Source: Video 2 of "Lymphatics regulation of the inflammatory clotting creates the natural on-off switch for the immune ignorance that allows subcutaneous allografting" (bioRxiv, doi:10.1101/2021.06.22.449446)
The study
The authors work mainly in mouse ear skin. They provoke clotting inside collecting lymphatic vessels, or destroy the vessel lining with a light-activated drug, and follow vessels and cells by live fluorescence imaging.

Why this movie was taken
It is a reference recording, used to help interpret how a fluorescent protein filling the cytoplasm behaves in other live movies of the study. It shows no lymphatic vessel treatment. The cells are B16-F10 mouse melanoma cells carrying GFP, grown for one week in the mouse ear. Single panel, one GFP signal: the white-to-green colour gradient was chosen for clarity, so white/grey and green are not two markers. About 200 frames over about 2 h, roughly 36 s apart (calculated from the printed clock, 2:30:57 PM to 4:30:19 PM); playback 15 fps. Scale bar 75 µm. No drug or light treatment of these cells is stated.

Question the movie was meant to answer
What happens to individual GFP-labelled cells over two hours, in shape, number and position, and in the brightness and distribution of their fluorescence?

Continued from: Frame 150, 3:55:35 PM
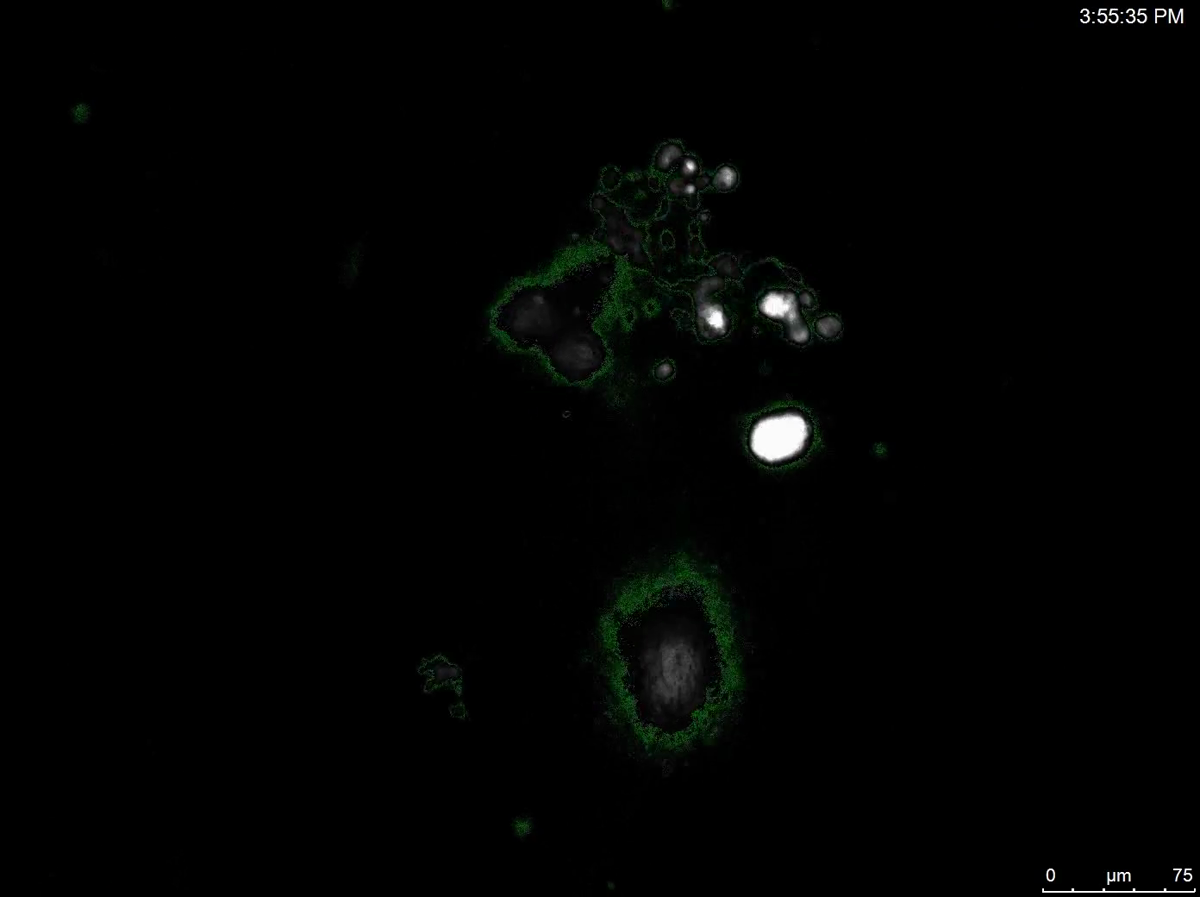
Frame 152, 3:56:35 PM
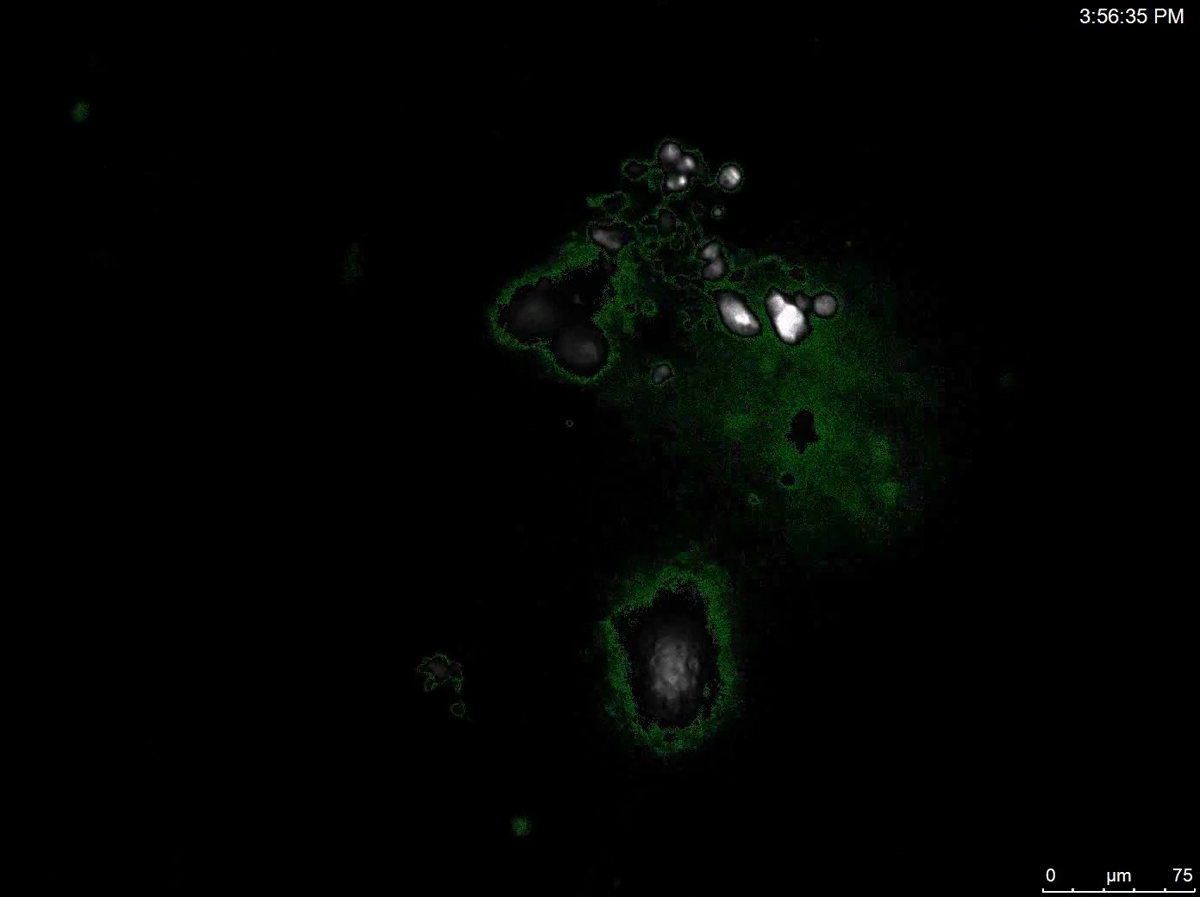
The rounded melanoma spindle bursts, releasing its soluble GFP into the surrounding tissue, so it dies by lysis, as in necrosis. At 3:56:05 it is still compact and saturated, having shifted only a few micrometres. By 3:56:35 the body is gone and a faint, uneven cloud roughly 150 µm across fills its surroundings. That spread in at most 30 seconds is about what free diffusion of a small protein in interstitial fluid would give, so the membrane probably opened widely, rather than leaking slowly. The dark islands near the centre are probably intermediate signal on this scale, marking a residue that still holds some GFP. Defocus is unlikely, because neighbouring bodies stay sharp.

Its rounding and stalling may have been the prelude, but its outline stays near 450–500 µm² over the preceding minutes, so no obvious swelling precedes the burst. Regulated lytic death or pores made by an unlabelled immune cell could cause this; osmotic swelling confined to depth is also possible. None is shown. The pieces of the upper cell keep their shared signal across the burst, so the two probable daughters part ways: one fragments with its GFP enclosed, as in apoptosis, while the other loses it at once.

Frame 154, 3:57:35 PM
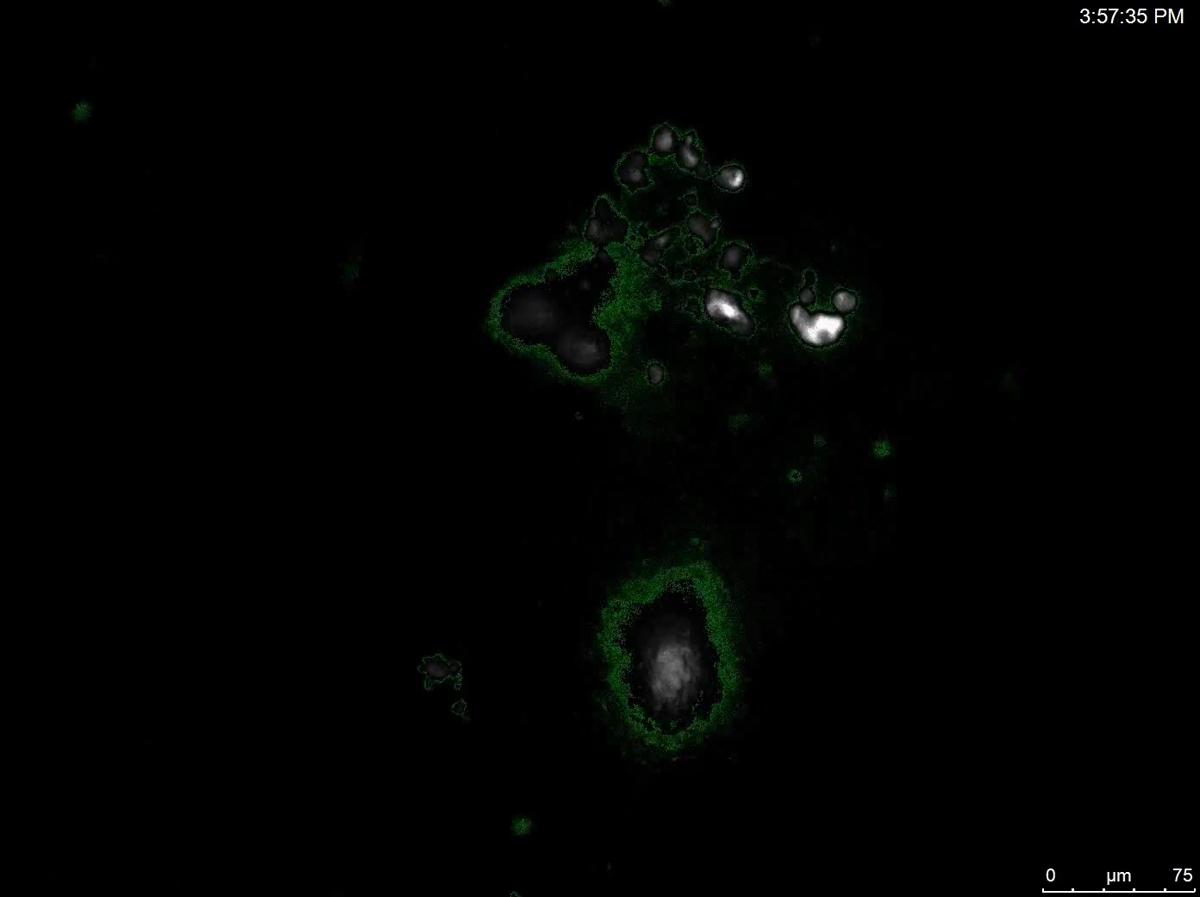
The burst melanoma body's GFP has already dispersed: by 3:57:05 the cloud is almost gone, leaving only a few dim specks, probably membrane-bound debris. This is what a one-off release thinning into three-dimensional tissue predicts; flow or vessel uptake may help clear it. The dark islands vanish too, so the residue I described either emptied within 30 seconds or was just the densest part of the cloud. A soluble filler thus reports lysis only briefly, easily missed between frames. The two left-hand cells and the large separate body keep their signal, so the loss is local.

The smaller free body stays bright beside the burst site. It stretches into a dumbbell by 3:57:05, while a round remnant moves about 10 µm away, then shifts about 15 µm and curves into a crescent against the remnants. That resembles a phagocyte cupping debris, but no engulfment is visible. The upper cluster rearranges and spreads into dimmer, separate bodies, through dispersal of fragments or of host cells carrying GFP.

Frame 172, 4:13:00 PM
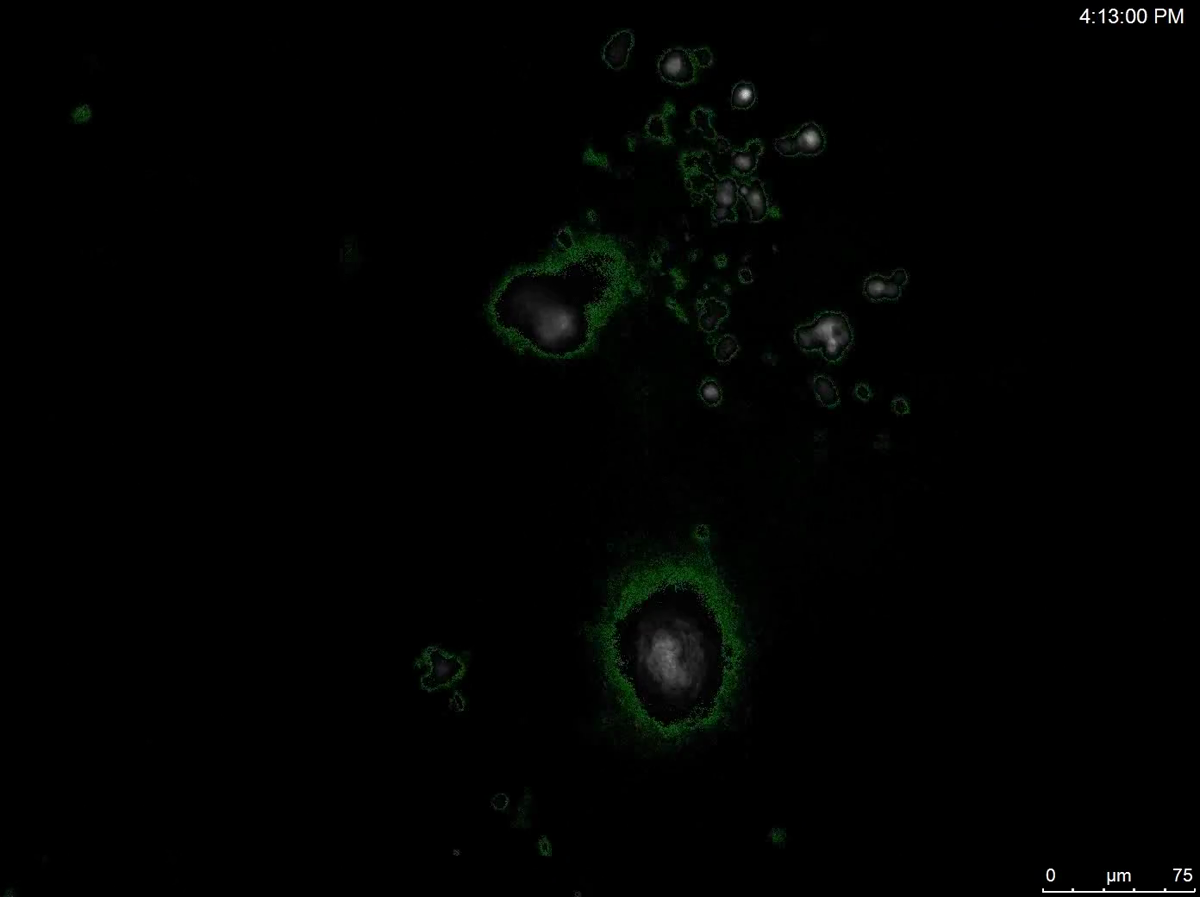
The GFP-filled material is dividing and dispersing into ever smaller bodies, as a cell does when it comes apart into apoptotic bodies. The upper cluster briefly lines up in a chain by 3:59–4:00, then scatters, reaching about 40–50 µm farther outward by 4:13, while the countable bodies rise from roughly 15 to 30. Their separate courses fit pieces carried by unlabelled host cells, or self-propelled pieces, better than one shared current.

Beside the burst site, two bright bodies remain at 4:00:35, but only one lobed bright body is evident at 4:06:22, with dimmer bodies around it, and the dispersed bodies together have lost over a third of their displayed signal. Merging alone would not lower the total, so break-up into thin pieces or departure from the focal plane fits better. A second lysis is also possible: the clock jumps almost six minutes here, and the earlier cloud cleared within about one. The survivor keeps reshaping but loses its saturation, through thinning, slow leakage, or GFP quenching in acidic phagosomes.

In the left-hand pair, the lower cell draws up against its dim neighbour and brightens, probably by contraction or by coming into focus, so the dimming I noted earlier was not steady loss. The large separate body stays put and keeps its GFP, so the dispersal is still local.

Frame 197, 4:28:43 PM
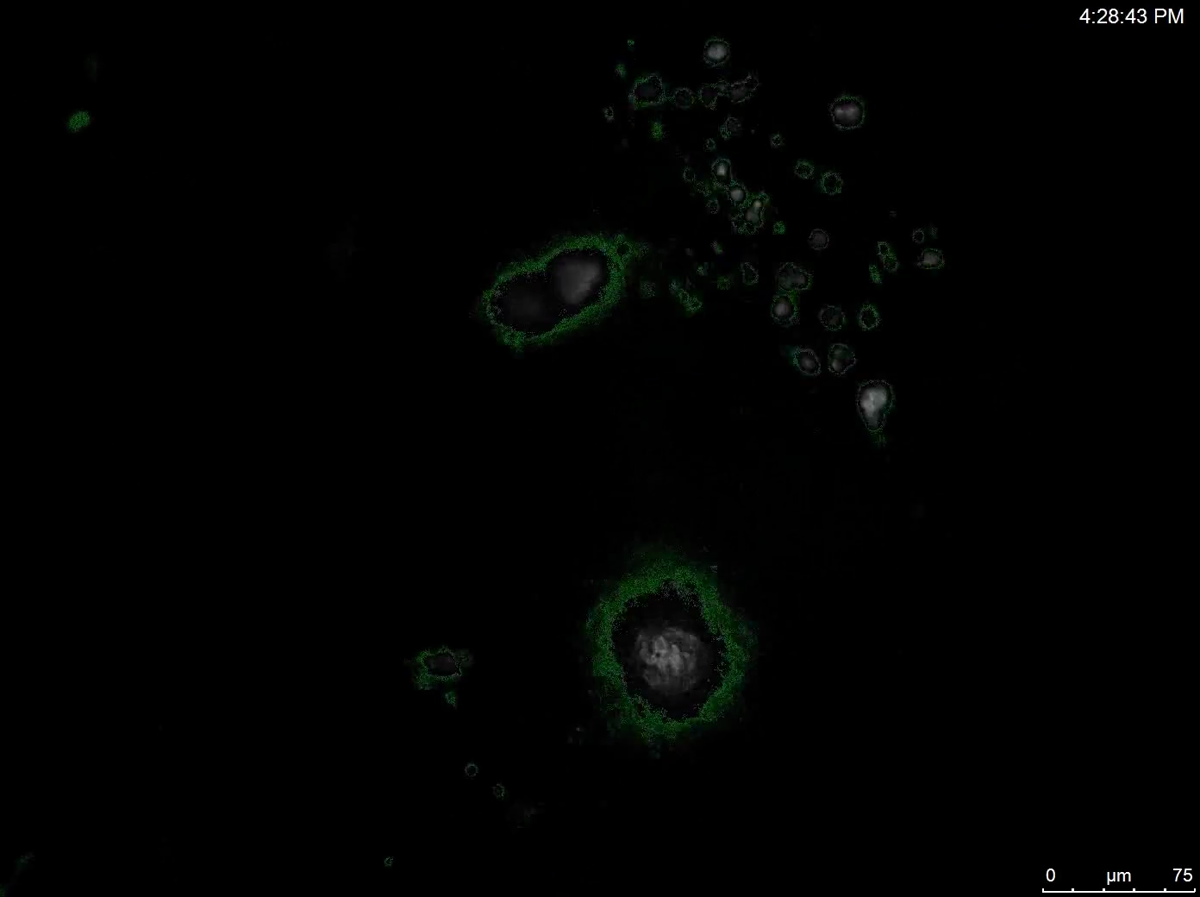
The left-hand pair now resolves into two rounded compartments, one bright and one dim, with a sharp border between them. The bright one, once below its neighbour, crosses the pair by about 25 µm, briefly splitting into two streaks near 4:15 and rounding up by 4:24. Soluble GFP should even out within an open cytoplasm, so two membrane-separated cells sliding past each other now fit better than contraction of one cell. The dim cell shrinks in outline and fades meanwhile, through flattening, being covered or slow GFP loss.

The dispersed bodies rise slightly in number, from roughly 30 to 40, and become dimmer while their overall territory grows little. Apoptotic bodies, some perhaps inside unlabelled host phagocytes, are probably dividing the GFP further, perhaps quenching or degrading it. One bright body, probably the same survivor, moves about 40 µm toward the upper cluster by 4:20, returns, and by 4:28 lies about 40 µm beyond its starting point on the other side, ending with a tapered tail. That suggests crawling, but its identity is uncertain across these intervals. No second lysis cloud is seen, though a brief one could be missed.

The large separate body slowly widens and rounds, its centre patchy but still bright, so field-wide bleaching is unlikely and its membrane is probably intact.

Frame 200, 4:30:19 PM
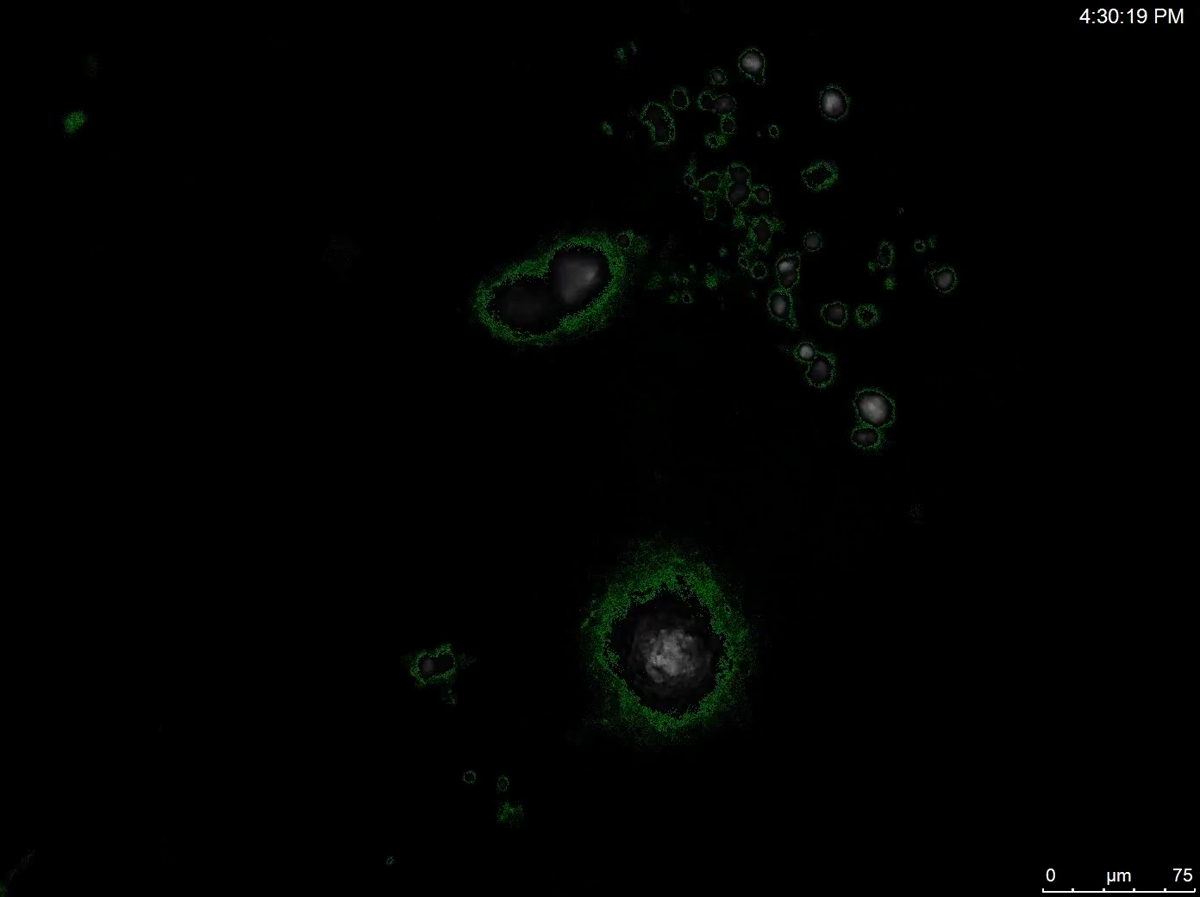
The dispersed GFP-filled bodies keep moving and reshaping separately. Two of the outermost bright bodies travel in roughly opposite directions, one covering about 20 µm in 96 seconds, so no shared current explains it. That pace suits host leukocytes that have taken up melanoma GFP, though self-propelled fragments remain possible without a host-cell marker.

The presumed survivor's tapered tail gives way by 4:29:13 to a separate, dim round body, so that tail was weak evidence for crawling. It was either a second body touching it or a piece then pinched off. The two part slightly, then touch again as the bright one rounds up. Nearby, two bodies press together, yet one stays bright and the other dim, which suggests contact without cytoplasmic mixing.

The left-hand pair keeps its brightness difference and the large body stays in place, both without visible GFP drainage. No new lysis cloud appears, so GFP loss ends as it began: local, alongside intact neighbours.

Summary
B16-F10 melanoma cells hold soluble GFP only while their membranes stay closed, so the signal tracks cytoplasm: it redistributes as cells reshape and vanishes if they open. From 2:31 to 3:22 the brightest cell retracted its process, rounded, re-extended and shifted toward its neighbour without visible GFP drainage. By 3:31, after a six-minute break in the recording, it was a mottled body joined by a thin neck to a saturated spindle. The tether broke at about 3:40. The cell had probably divided, and both parts stayed bright, so they resealed.

The two parts then met different ends. From 3:44 the upper one shed a fast-moving lobe and broke through beaded strands into smaller bodies that kept their GFP, which fits apoptosis. The spindle rounded up, then disappeared between 3:56:05 and 3:56:35, leaving a diffuse cloud that had nearly cleared by 3:57:05, which is best explained by necrotic lysis. By 4:30 about 40 small, mostly dim bodies had scattered. The large separate body kept its signal throughout, so the loss was local. No caspase, nuclear, membrane-permeability or host-cell marker confirms either death or who moves the pieces.

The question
The movie answers this largely. Shape, position and number clearly change: one bright cell becomes two bodies (3:31–3:40), and further break-up leaves a handful of free pieces by 3:52, about 30 bodies by 4:13 and about 40 at the end. Those are not a cell count, because most are probably fragments. GFP behaves in three ways: it moves with cytoplasm, is partitioned among pieces that stay enclosed, and is lost within 30 seconds in one body. That difference separates fragmentation from lysis: the fragments' shared signal hardly changes as the spindle's vanishes. Slow dimming remains ambiguous among thinning, defocus, leakage and quenching; in the left-hand pair one cell fades while the other stays bright. Saturation prevents a full GFP balance, and clock jumps of about six minutes before 3:31 and before 4:06 hide the making of the two bodies and break individual identities.

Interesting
1. GFP-filled pieces move at 10–40 µm/min, reverse and follow separate courses. Leukocytes crawl at about 17–25 µm/min in mouse ear dermis [PMC3581585], so unlabelled neutrophils may be towing or carrying apoptotic bodies, or contractile fragments may move themselves. The first large pieces came straight from the parent, so for them I favour fragments; for the late small bodies I cannot choose. Imaging in LysM-reporter mice, with a pH-stable red protein beside GFP in the tumour cells, would test uptake and acidic quenching.

2. The spindle separates through a thinning tether and jumps about 20 µm when it breaks. I favour abscission after division, with moderate confidence; large-fragment shedding or being pulled apart by unseen cells remain possible. A nuclear label, a membrane label and three-dimensional imaging would show whether each part has a nucleus.

3. Probable sisters die differently at nearly the same time. The spindle rounds, stalls and bursts without obvious swelling, while the other fragments. Regulated lytic death, osmotic rupture or immune attack could each explain the burst, and light damage from imaging could have contributed to both. A caspase reporter and propidium iodide would separate the two deaths, and loss of gasdermin, MLKL, NINJ1 or host perforin would test the lytic route.

